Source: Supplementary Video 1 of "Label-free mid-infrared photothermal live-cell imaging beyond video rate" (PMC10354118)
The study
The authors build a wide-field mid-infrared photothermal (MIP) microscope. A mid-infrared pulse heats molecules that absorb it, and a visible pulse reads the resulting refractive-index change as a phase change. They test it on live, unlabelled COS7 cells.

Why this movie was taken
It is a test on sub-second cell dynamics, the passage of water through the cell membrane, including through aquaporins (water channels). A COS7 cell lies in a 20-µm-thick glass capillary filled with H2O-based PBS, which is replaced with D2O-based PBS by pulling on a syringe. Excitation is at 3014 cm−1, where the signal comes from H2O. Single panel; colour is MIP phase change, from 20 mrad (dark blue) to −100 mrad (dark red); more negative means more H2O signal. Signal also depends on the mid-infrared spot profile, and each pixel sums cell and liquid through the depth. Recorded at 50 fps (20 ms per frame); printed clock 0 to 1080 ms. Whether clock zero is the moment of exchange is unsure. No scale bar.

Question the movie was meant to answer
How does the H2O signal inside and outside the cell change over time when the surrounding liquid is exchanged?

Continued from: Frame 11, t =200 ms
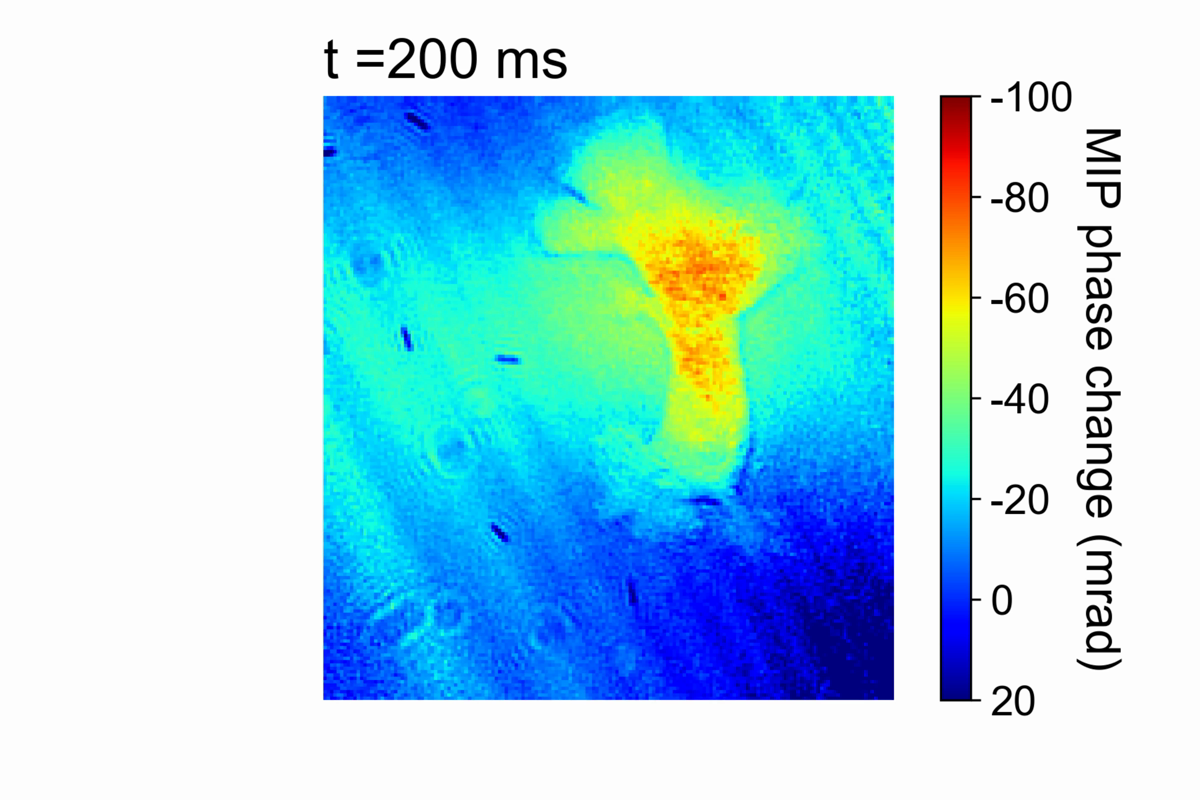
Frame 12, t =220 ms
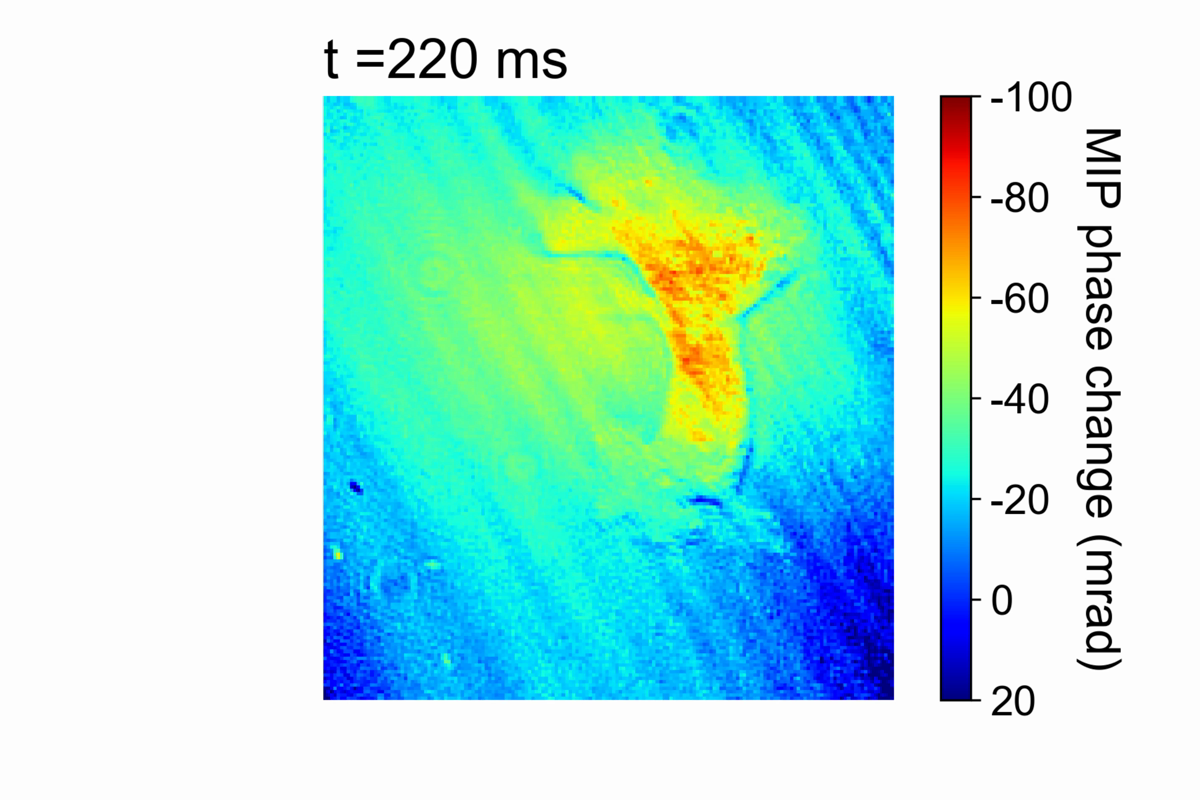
The cell still holds more H2O signal than its bath, but the bath signal is uneven and not running steadily toward D2O. Liquid to its left and below becomes more negative, from about −5 to −40 mrad to about −20 to −50, while liquid beyond its upper right weakens slightly. The core stays near −55 to −70 and the lower end gains slightly. The local steps between cell and adjacent liquid stay near 25 mrad on both sides of the lower limb, so net H2O efflux is not visible.

Water released by the cell could not supply so broad a rise. Liquid past the lower end is still positive, so the additive shift continues: D2O has a lower refractive index, and composition changes between pulse-on and pulse-off images could move the phase without heating. The oblique bands across liquid and cell have the direction of those visible faintly since clock zero, before the bath changed, so they are probably optical interference, not streams.

The cell stays attached, with no obvious shrinkage or swelling. The ragged patches beyond its lower end persist, which supports thin lamella.

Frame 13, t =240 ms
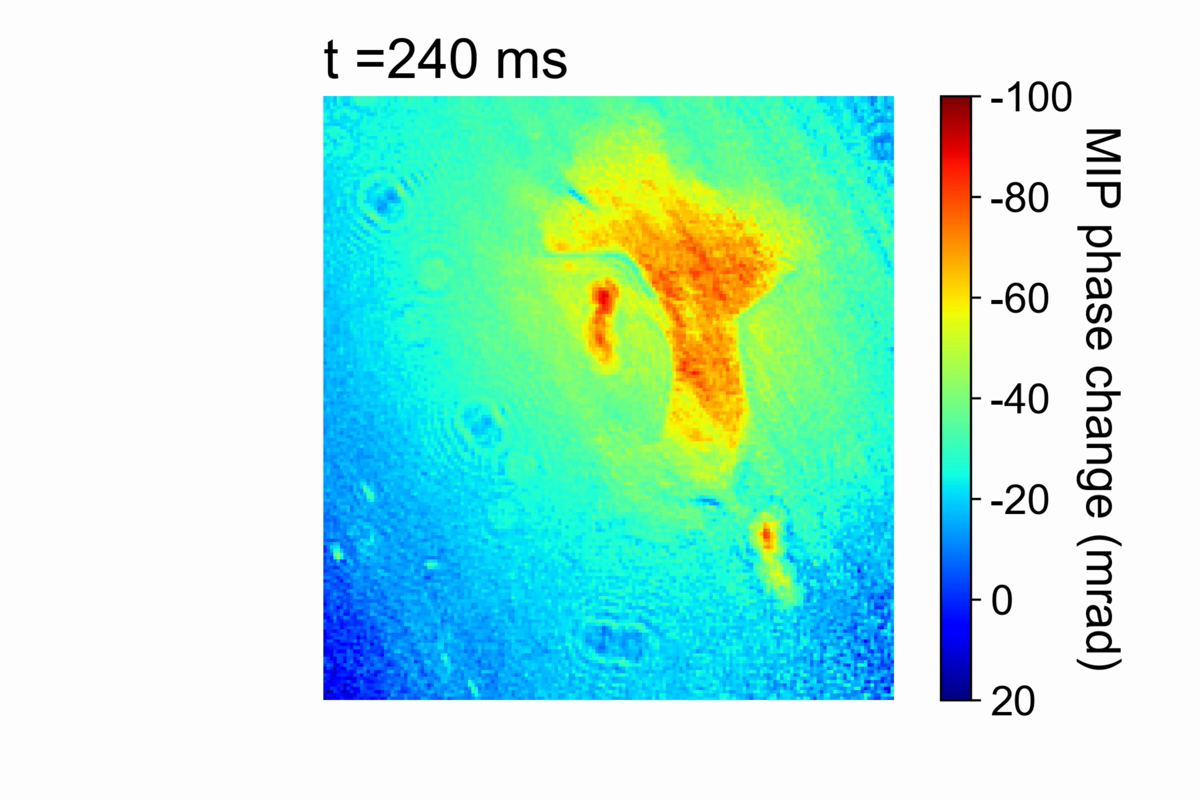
The cell still reads richer in H2O than its bath, but no loss across the membrane can be measured yet. The core becomes somewhat more negative, about −63 to −76 mrad, and liquid beyond the notched flank goes to about −35 to −45, while liquid to the left weakens to about −28. Both the core and the flank liquid shift by about 9 mrad, and the last positive patch past the lower end disappears, so this is mostly the additive shift subsiding and not a gain of H2O. The steps at the lower limb's edges hold near 23-26 mrad.

Against clock zero the core is lower by about 10 mrad, liquid beyond the flank by about 16 and liquid on the left by about 30. The bath has thus lost more than the cell, and D2O in liquid over the cell could account for the core's fall.

Two elongated bodies appear abruptly in the liquid, reaching about −80 to −90 mrad. They are probably drifting debris or cell fragments; moving between pulses could create that phase signal without H2O. The ragged fringe below the cell has largely smoothed out, weakening the lamella reading, while the cell's main outline holds.

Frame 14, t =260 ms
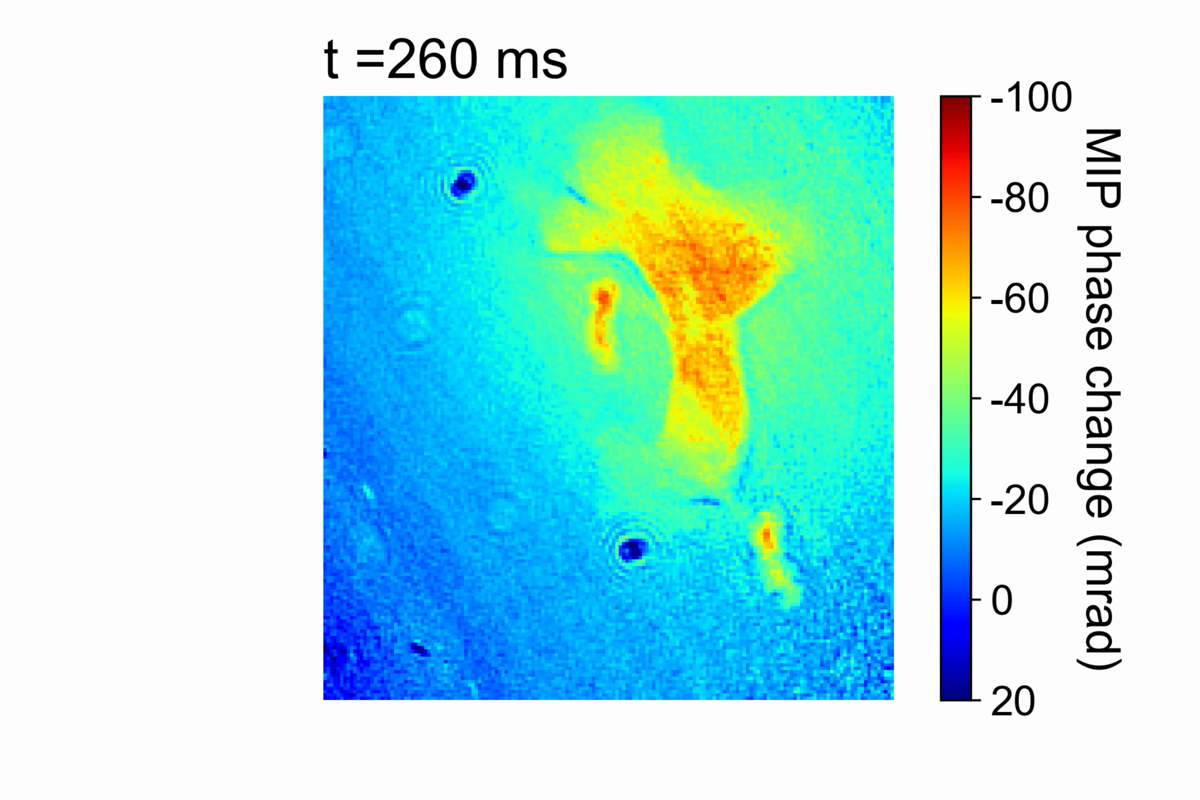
D2O-based saline is probably still replacing H2O around the cell, while the cell keeps more of its own. Liquid to its left and below weakens by roughly 6-10 mrad, to about −15 to −20 away from the cell, and liquid beyond the notched flank by about 6-8. The core drops only about 2 mrad, to roughly −61 to −73, and the lower limb about 4. The contrast between cell and adjacent liquid therefore grows, to about 27-30 mrad at the lower limb. D2O in the liquid above the cell could account for the small falls, so efflux across the membrane is still not separable.

The upper lobe and pointed left end now stand out more sharply, and a faint, bordered apron appears beside the lower end. That again favours thin lamella retaining some H2O, against the doubt at 240 ms.

The two elongated bodies have not moved, although specks around them have, so they were not drifting freely over these 20 ms. They may be attached, perhaps small cell fragments or processes; retained H2O or heated protein and lipid could give their signal, which has weakened slightly.

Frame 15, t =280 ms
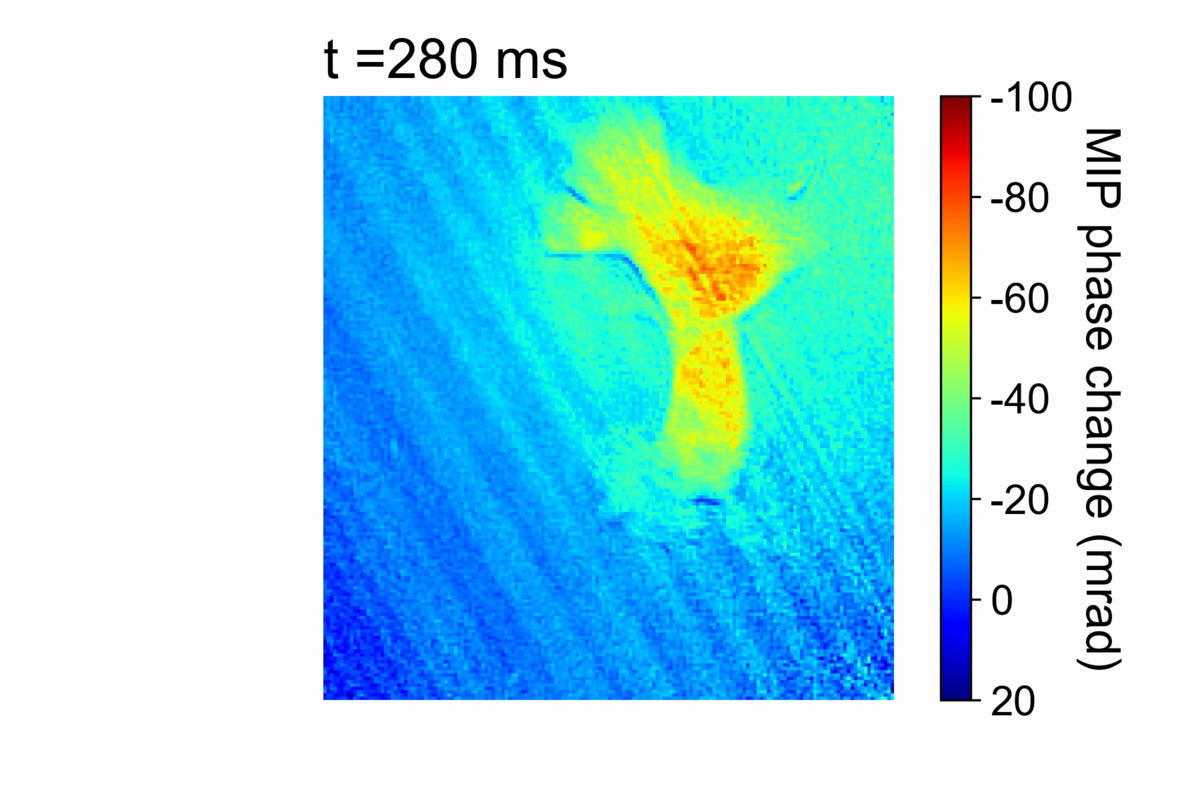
D2O-based saline is probably still thinning the H2O around the cell, which keeps its excess over the bath. Liquid beyond the notched flank weakens by about 5-8 mrad, to roughly −25 to −35, and the lower limb falls by a similar amount. The core and upper lobe fall by only about 3, the core still reaching −65 to −70 over a smaller area. D2O replacing H2O in the liquid above the cell could explain these falls, so efflux across the membrane is still not separable. The gap between cell and adjacent liquid continues to widen, to just over 30 mrad at both edges of the limb, as expected when the bath runs ahead of a cell that retains its water.

Oblique bands return through the liquid and faintly across the core. They have the same direction as before and cross cell and liquid alike, so they are probably interference and say nothing about mixing. The ragged apron at the lower end reappears against the weaker bath, again favouring thin lamella.

Both elongated bodies have vanished while the cell outline holds, so an attached process is unlikely; they were probably loose material that paused, then washed away.

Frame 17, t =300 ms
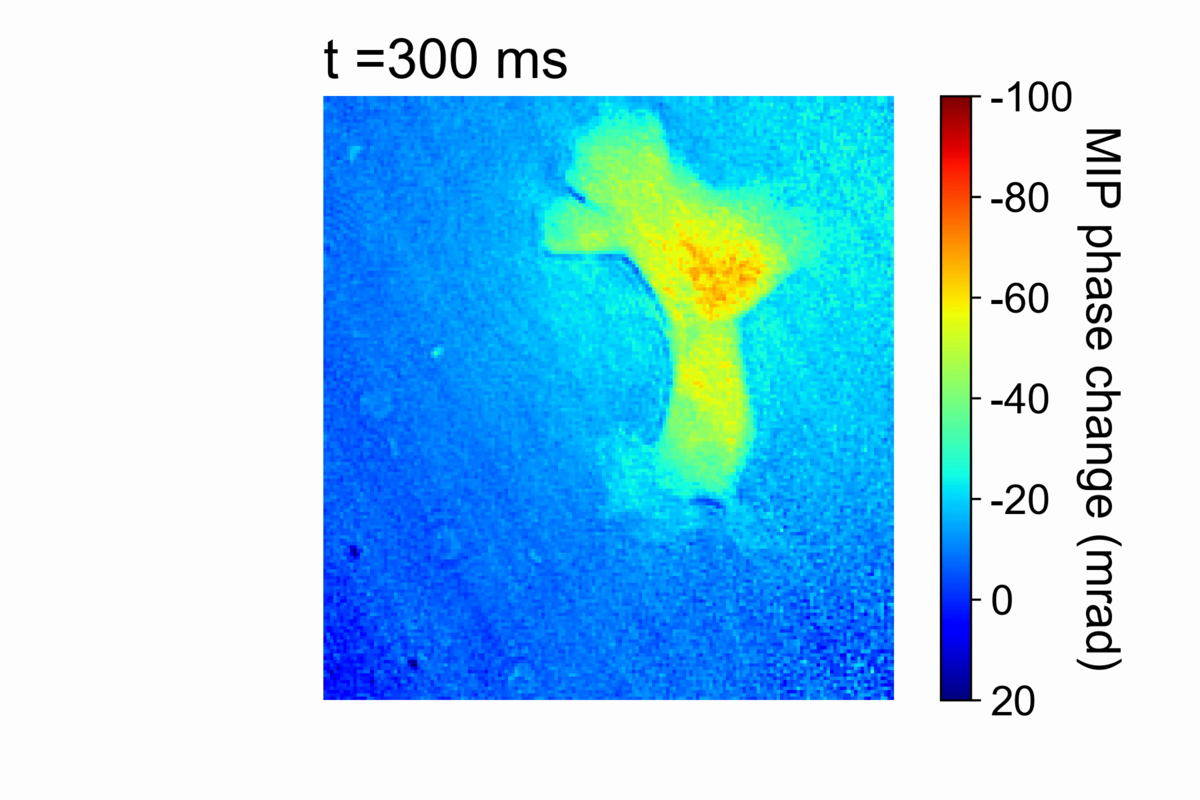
D2O-based saline is still thinning the H2O around the cell, now more evenly, while the cell keeps its excess. Liquid falls by roughly 4-7 mrad, to about −20 to −25 beyond the notched flank and −5 to −15 well to the left. The core and lower limb fall by 5-6, to about −51 to −66 and −42 to −55. A weaker pulse would cut the core most in mrad, so D2O replacing H2O above the cell fits better. The cell–bath difference is nearly unchanged, about 37 mrad for the core and 30 for the limb, so efflux is still not resolved.

Since clock zero, liquid beyond the flank has lost more signal than the core, which favours H2O retained behind the membrane. The whole outline is distinct and unshrunken.

A boundary now appears inside the outline: across the narrow neck, signal drops by about 15 mrad from core to lower limb, where the early frames showed no step. This could mark a sudden change in thickness, or two cells in contact.

The ragged apron stays put, supporting lamella. Something so thin should exchange within tens of milliseconds on its own, so heated protein and lipid, or water supplied from the cell body, may contribute to its signal.

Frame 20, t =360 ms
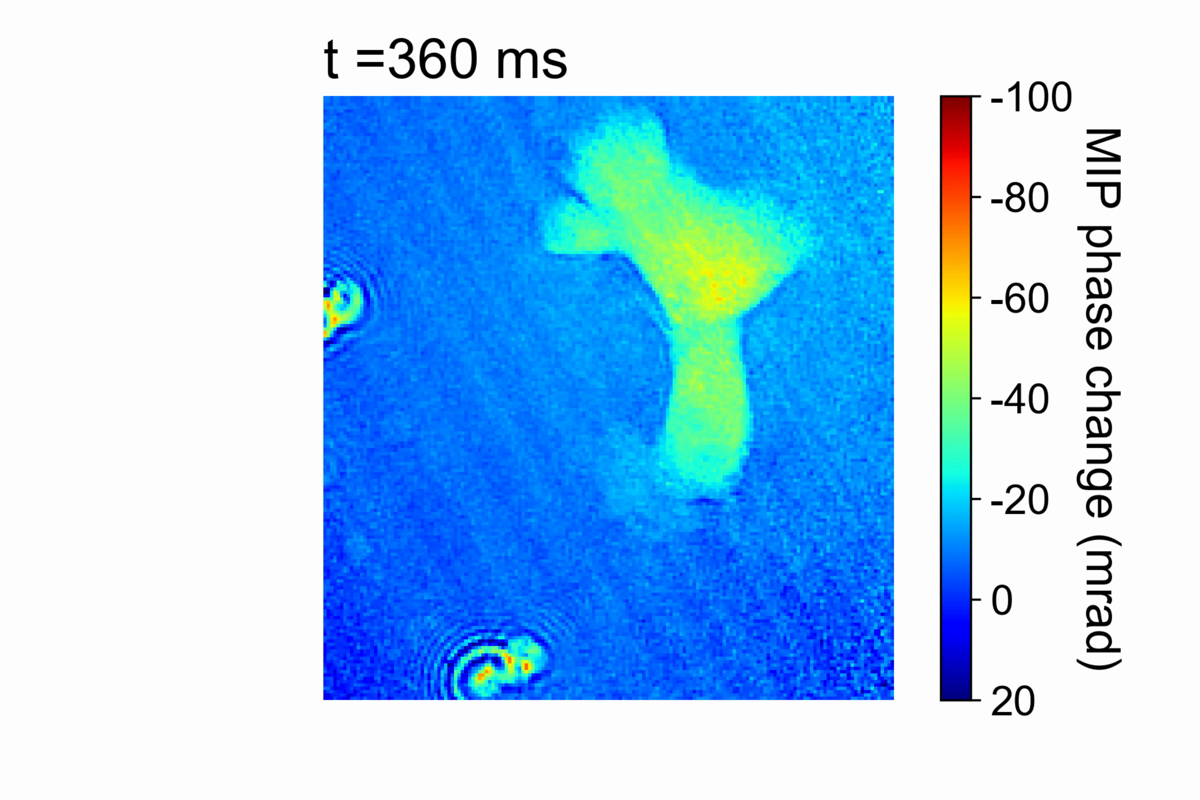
The cell may now be starting to lose H2O across its membrane. The bath thins first, mostly in the first 20 ms, to about −12 to −15 mrad near the cell, then nearly levels off. The cell drops with it and then keeps fading over the next 40 ms, reaching about −41 to −55 in the core and −32 to −43 in the lower limb. A fall that continues over a roughly steady bath is what efflux through lipid and any aquaporins should produce. Relative to the bath the loss since 300 ms is only about 3 mrad in the core and 5 in the limb, however, and a weaker pulse would also dim the cell more than the bath.

The limb's tip and ragged apron are fading toward bath level. The remaining apron signal could still be protein and lipid. The outline has not shrunk, consistent with D2O replacing the H2O lost. The step across the neck, about 15 mrad, stays in the same place.

Two ringed bodies newly present in the liquid are probably drifting cells or debris, so their strong signal need not mean H2O.

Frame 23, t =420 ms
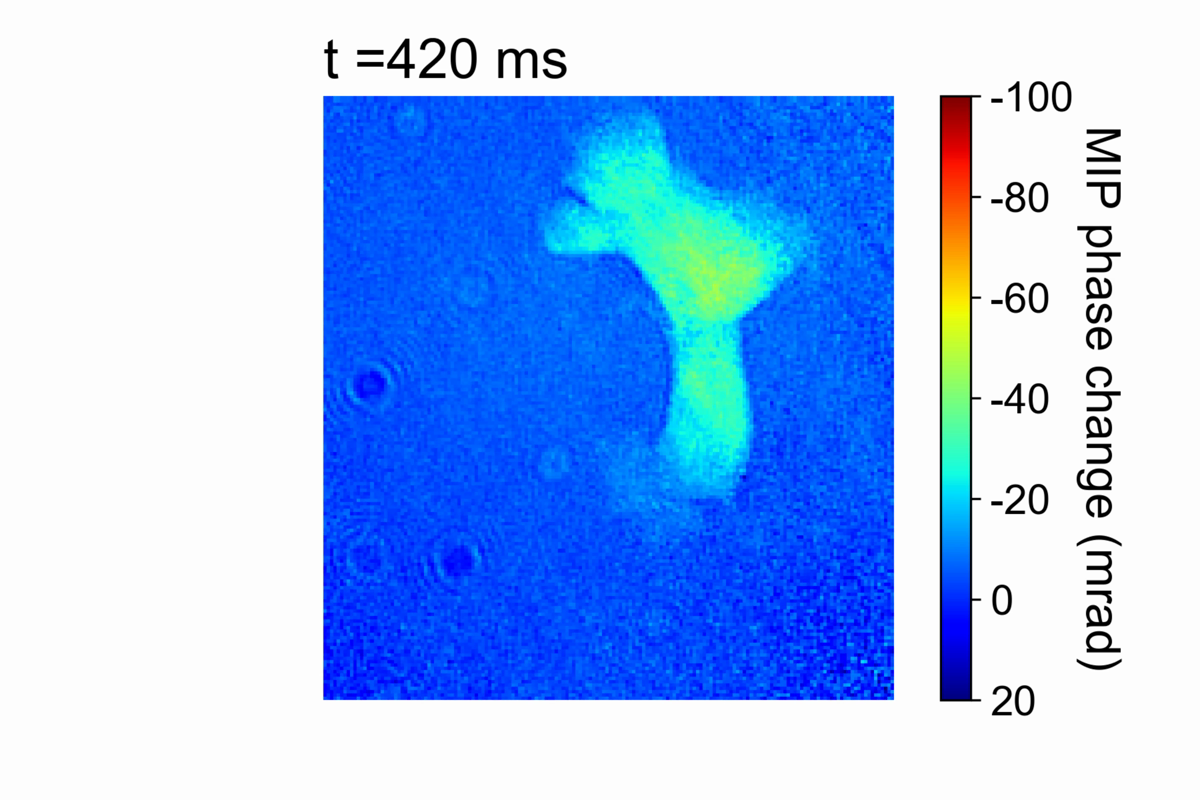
The cell is now probably losing H2O across its membrane, exchanging it for D2O. The bath thins mostly in the first 20 ms and then nearly levels at about −5 to −8 mrad near the cell. The cell keeps fading: the core falls to about −28 to −43, the lower limb to about −23 to −32. Its excess over the bath is narrowing, from about 34 to 30 mrad in the core and 26 to 21 in the limb, and because the decline has lasted several frames over an almost steady bath, efflux is better supported than at 360 ms. A gradual weakening of the pulse could still mimic this, since a bath near zero would barely show it.

Free water crosses a few micrometres of liquid in roughly 10 ms, so a cell still rich in H2O this long after the bath thinned suggests that the membrane sets the pace. Lipid and aquaporin shares remain unknown.

The cell has not shrunk, as expected if D2O replaces lost H2O. The core remains sharply brighter in H2O signal than the lower limb across the neck, so the two sides do not behave as one evenly mixed column of water. The thin apron remains faintly visible.

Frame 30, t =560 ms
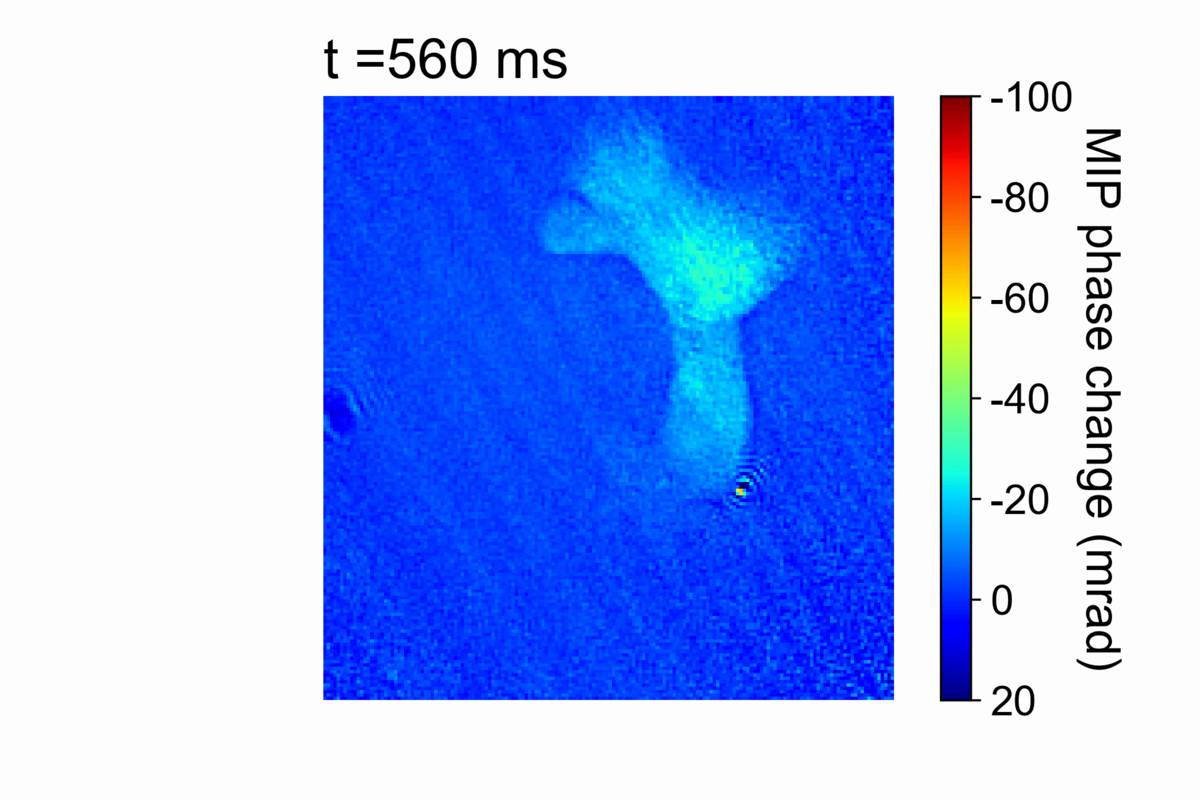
The cell keeps losing H2O through its membrane, with D2O taking its place, and the loss now looks like a smooth decay. The core fades to roughly −17 to −28 mrad and the lower limb to −13 to −19, while the bath slips only a few mrad. The excess over the bath shrinks by about 35% in the core and 42% in the limb in 140 ms, implying time constants of roughly 330 and 260 ms. Diffusion across a cell a few micrometres thick should take only about 10 ms, so the membrane is probably rate-limiting. The limb keeps the same width, which fits exchange without net volume loss; lipid and aquaporin shares stay unknown.

The faster loss below the neck than above it fits either a thinner part or a second cell touching the first. The apron has nearly faded into the bath, but it began weak and has lost about half its excess in these 140 ms, little faster than the thick parts. That favours H2O in thin lamella, fed from the cell body or held by sluggish liquid. Oblique bands come and go with the same orientation over a nearly H2O-free bath, so they are probably optical interference.

